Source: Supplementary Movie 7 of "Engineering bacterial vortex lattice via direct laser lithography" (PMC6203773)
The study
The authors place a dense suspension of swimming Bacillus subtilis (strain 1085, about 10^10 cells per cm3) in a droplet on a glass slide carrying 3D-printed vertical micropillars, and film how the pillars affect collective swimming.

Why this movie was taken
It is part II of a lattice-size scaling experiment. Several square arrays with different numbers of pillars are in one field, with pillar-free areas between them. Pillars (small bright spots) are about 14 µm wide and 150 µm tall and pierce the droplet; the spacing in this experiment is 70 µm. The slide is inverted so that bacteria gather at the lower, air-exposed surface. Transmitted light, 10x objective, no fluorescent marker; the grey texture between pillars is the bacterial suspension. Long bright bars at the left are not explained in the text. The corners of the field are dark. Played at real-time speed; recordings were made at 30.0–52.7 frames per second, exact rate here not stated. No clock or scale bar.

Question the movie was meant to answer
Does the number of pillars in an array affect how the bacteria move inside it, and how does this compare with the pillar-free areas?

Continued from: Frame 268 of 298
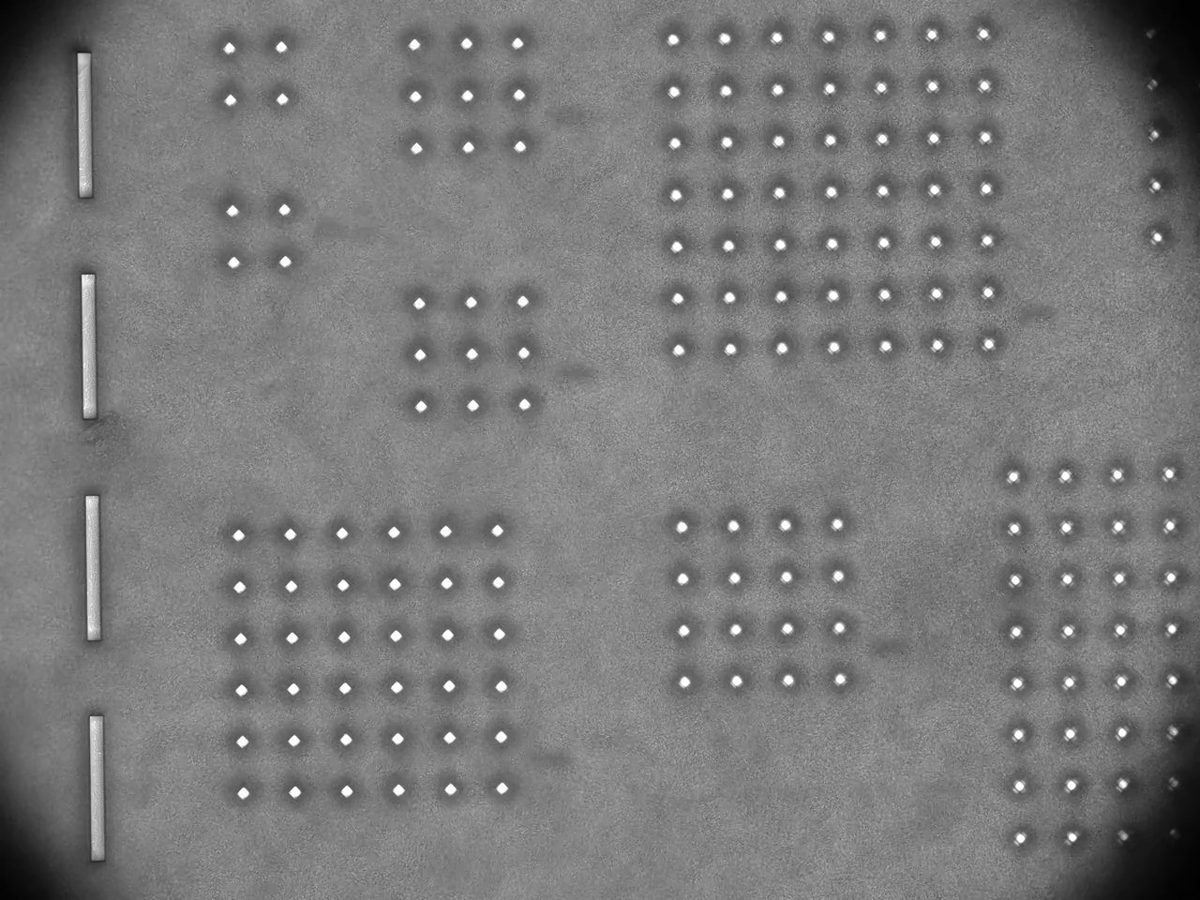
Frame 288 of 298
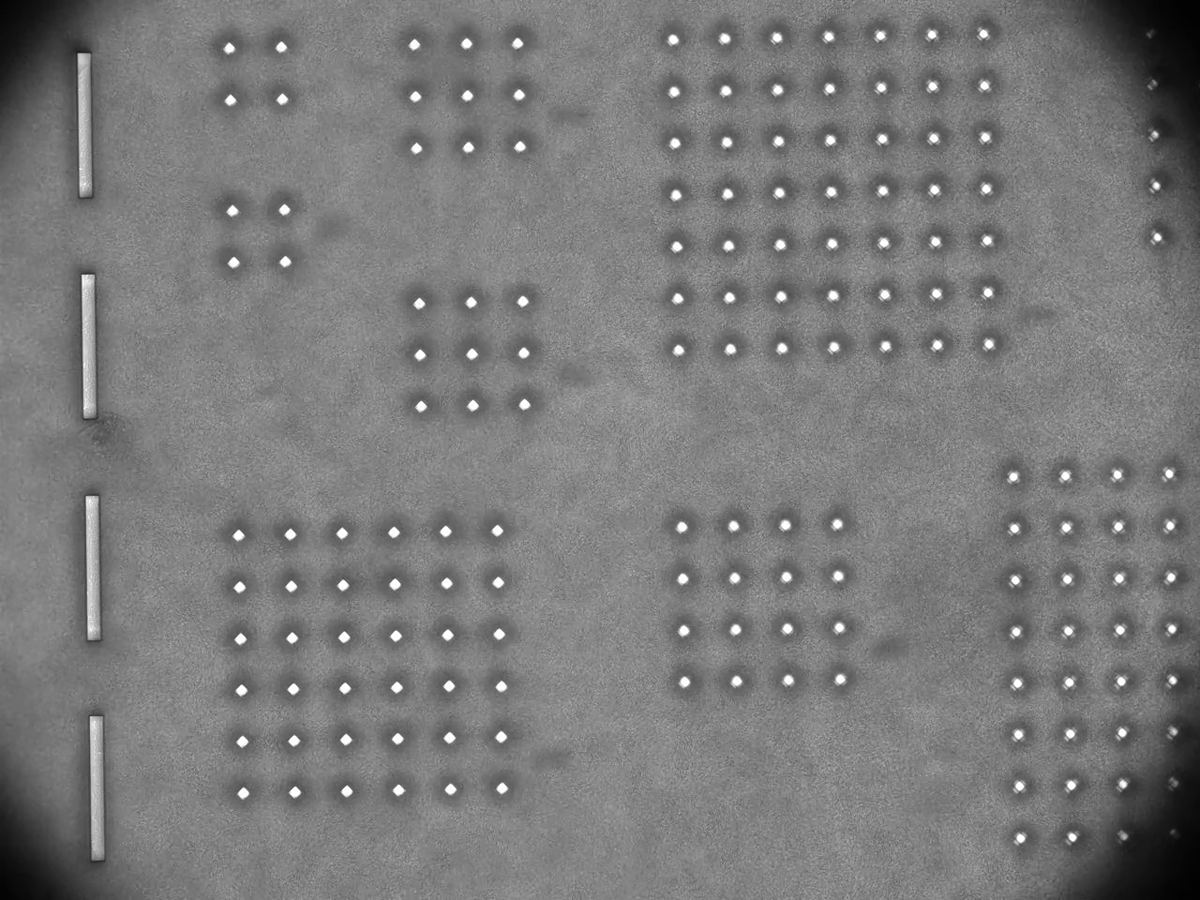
The bacteria keep the 7×7 near 99% opposed for another 0.4 to 0.7 s. The 4×4 falls to about 75% because the corner and edge gaps that reversed stay reversed for most of the interval, and the upper 2×2 turns counterclockwise once more. Between the 4×4, the 7×7 and the large cut-off array, the open swirl now turns counterclockwise, where one around frame 80 turned clockwise: without pillars the same place keeps neither a swirl nor its direction.

About 5.5 to 9.6 s have passed. Cells in a 7×7 gap, moving near 0.8 µm per frame, have covered about 200 µm, and a swirl about 25 µm from its centre has made roughly one turn. Most inner gaps have done so in a single direction. Pillar number therefore changes how long and in what arrangement cells circulate, without changing where they gather.

The smudges beside the arrays waver in outline but stay in place, as expected of fixed marks seen through the moving crowd.

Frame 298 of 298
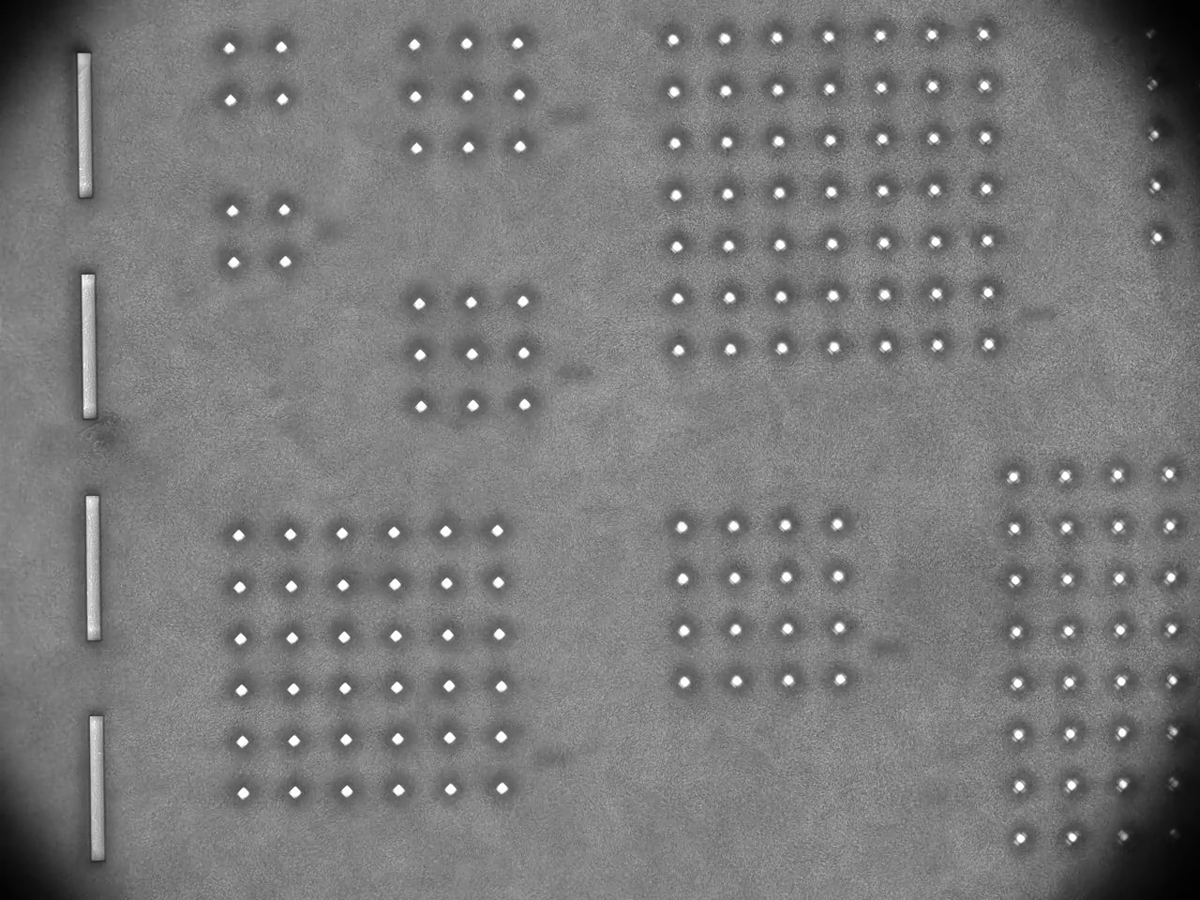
The bacteria end the movie with the 7×7 still almost perfectly alternating, about 98% of neighbouring gaps opposed. In the 4×4 the edge gap that had reversed turns back while its corner neighbour stays reversed, leaving about 81%. The upper 2×2 remains counterclockwise, and one 3×3 is at chance. Open swirls keep changing place and sense.

Over about 5.6 to 9.9 s, then, 20 of the 36 gaps in the 7×7 never reversed, against 7 of 25 in the 6×6, 3 of 9 in the 4×4 and none in the 3×3 or 2×2 arrays. Inner gaps were the steadiest and corners the least steady, which supports the idea that opposing neighbours stabilise a swirl. The 6×6 was no better ordered than the 4×4, so pillar number is not the only influence.

The layer is as even as at the start, so the pillars organised rotation and not crowding. The smudges beside the arrays have kept their places throughout and are probably printed marks.

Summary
*Bacillus subtilis* cells push fluid along their axis with flagellar bundles; neighbours align and their combined flows make jets and swirls. In the pillar-free areas these swirls are roughly 100 µm across, the crowd streams at about 1.6 µm per frame (47 to 83 µm/s at the reported rates), and memory of rotation at a fixed place halves within about 15 frames (0.3 to 0.5 s). A jet up to about 600 µm long formed between the 4×4 and 7×7 arrays around frames 163 to 190 and then broke up.

Inside the larger arrays, each 70 µm gap holds one swirl. Cells there move at about half the open speed, and neighbouring swirls mostly turn in opposite directions, a checkerboard already present at the start. Reversals occur mainly, though not only, in outer gaps, and many are undone. Over 298 frames (about 5.6 to 9.9 s) the layer stayed even inside and outside all arrays, so the order lies in the direction of motion, not in where cells gather.

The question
Yes, pillar number affects the motion. Neighbouring gaps turned oppositely in about 97% of pairs in the 7×7, 88% in the 4×4, 87% in the 6×6 and 81% in the cut-off large array, but only 73% and 57% in the two 3×3 arrays. The same test on imaginary gaps in the open areas gave 52%, where chance is 50%. The single gap of each 2×2 turned about half as strongly as a 7×7 gap, and the upper one reversed repeatedly. Twenty of 36 gaps in the 7×7 never reversed, against 7 of 25 in the 6×6, 3 of 9 in the 4×4, and none in the smaller arrays or the open areas. Inner gaps were steadier than corners, which suggests that opposing neighbours stabilise a swirl.

The trend is not strictly graded: the 4×4 matched the 6×6 here. In the companion recording, two 3×3 arrays again showed weak order and a 7×7 the strongest, but an 8×8 was only modestly ordered. Few arrays of each size were filmed and the movie is short. The swirl directions agree with the authors' own overlay of the same frames in about 95% of cases.

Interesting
1. Pairs of adjoining gaps sometimes reverse together, as in the 4×4 around frames 82 to 93 and again from about 259, and in the outer row of the 7×7 around 154 to 168. The pair stays opposed internally but clashes with its surroundings. Confidence that the reversals are real: high for the strong swirls; that one drives the other: low. Longer recordings could test which gap turns first.

2. The 4×4 showed a complete checkerboard around frames 119 to 156 but lost it later at the side facing the darker open zone. Turbulence entering from that side could be responsible. Confidence: low. Repeating the array in different positions on the slide would test this.

3. The darker zone between the 4×4 and the large array stays with the slide in the companion recording and cells cross it at normal speed, so it is neither uneven light nor a stalled crowd. Confidence: high. The rippled patch at a bar end is probably a floating flake or bubble lodged there, since a similar patch drifts freely in the companion recording. Confidence: moderate. A closer view of the surface would show what it is.

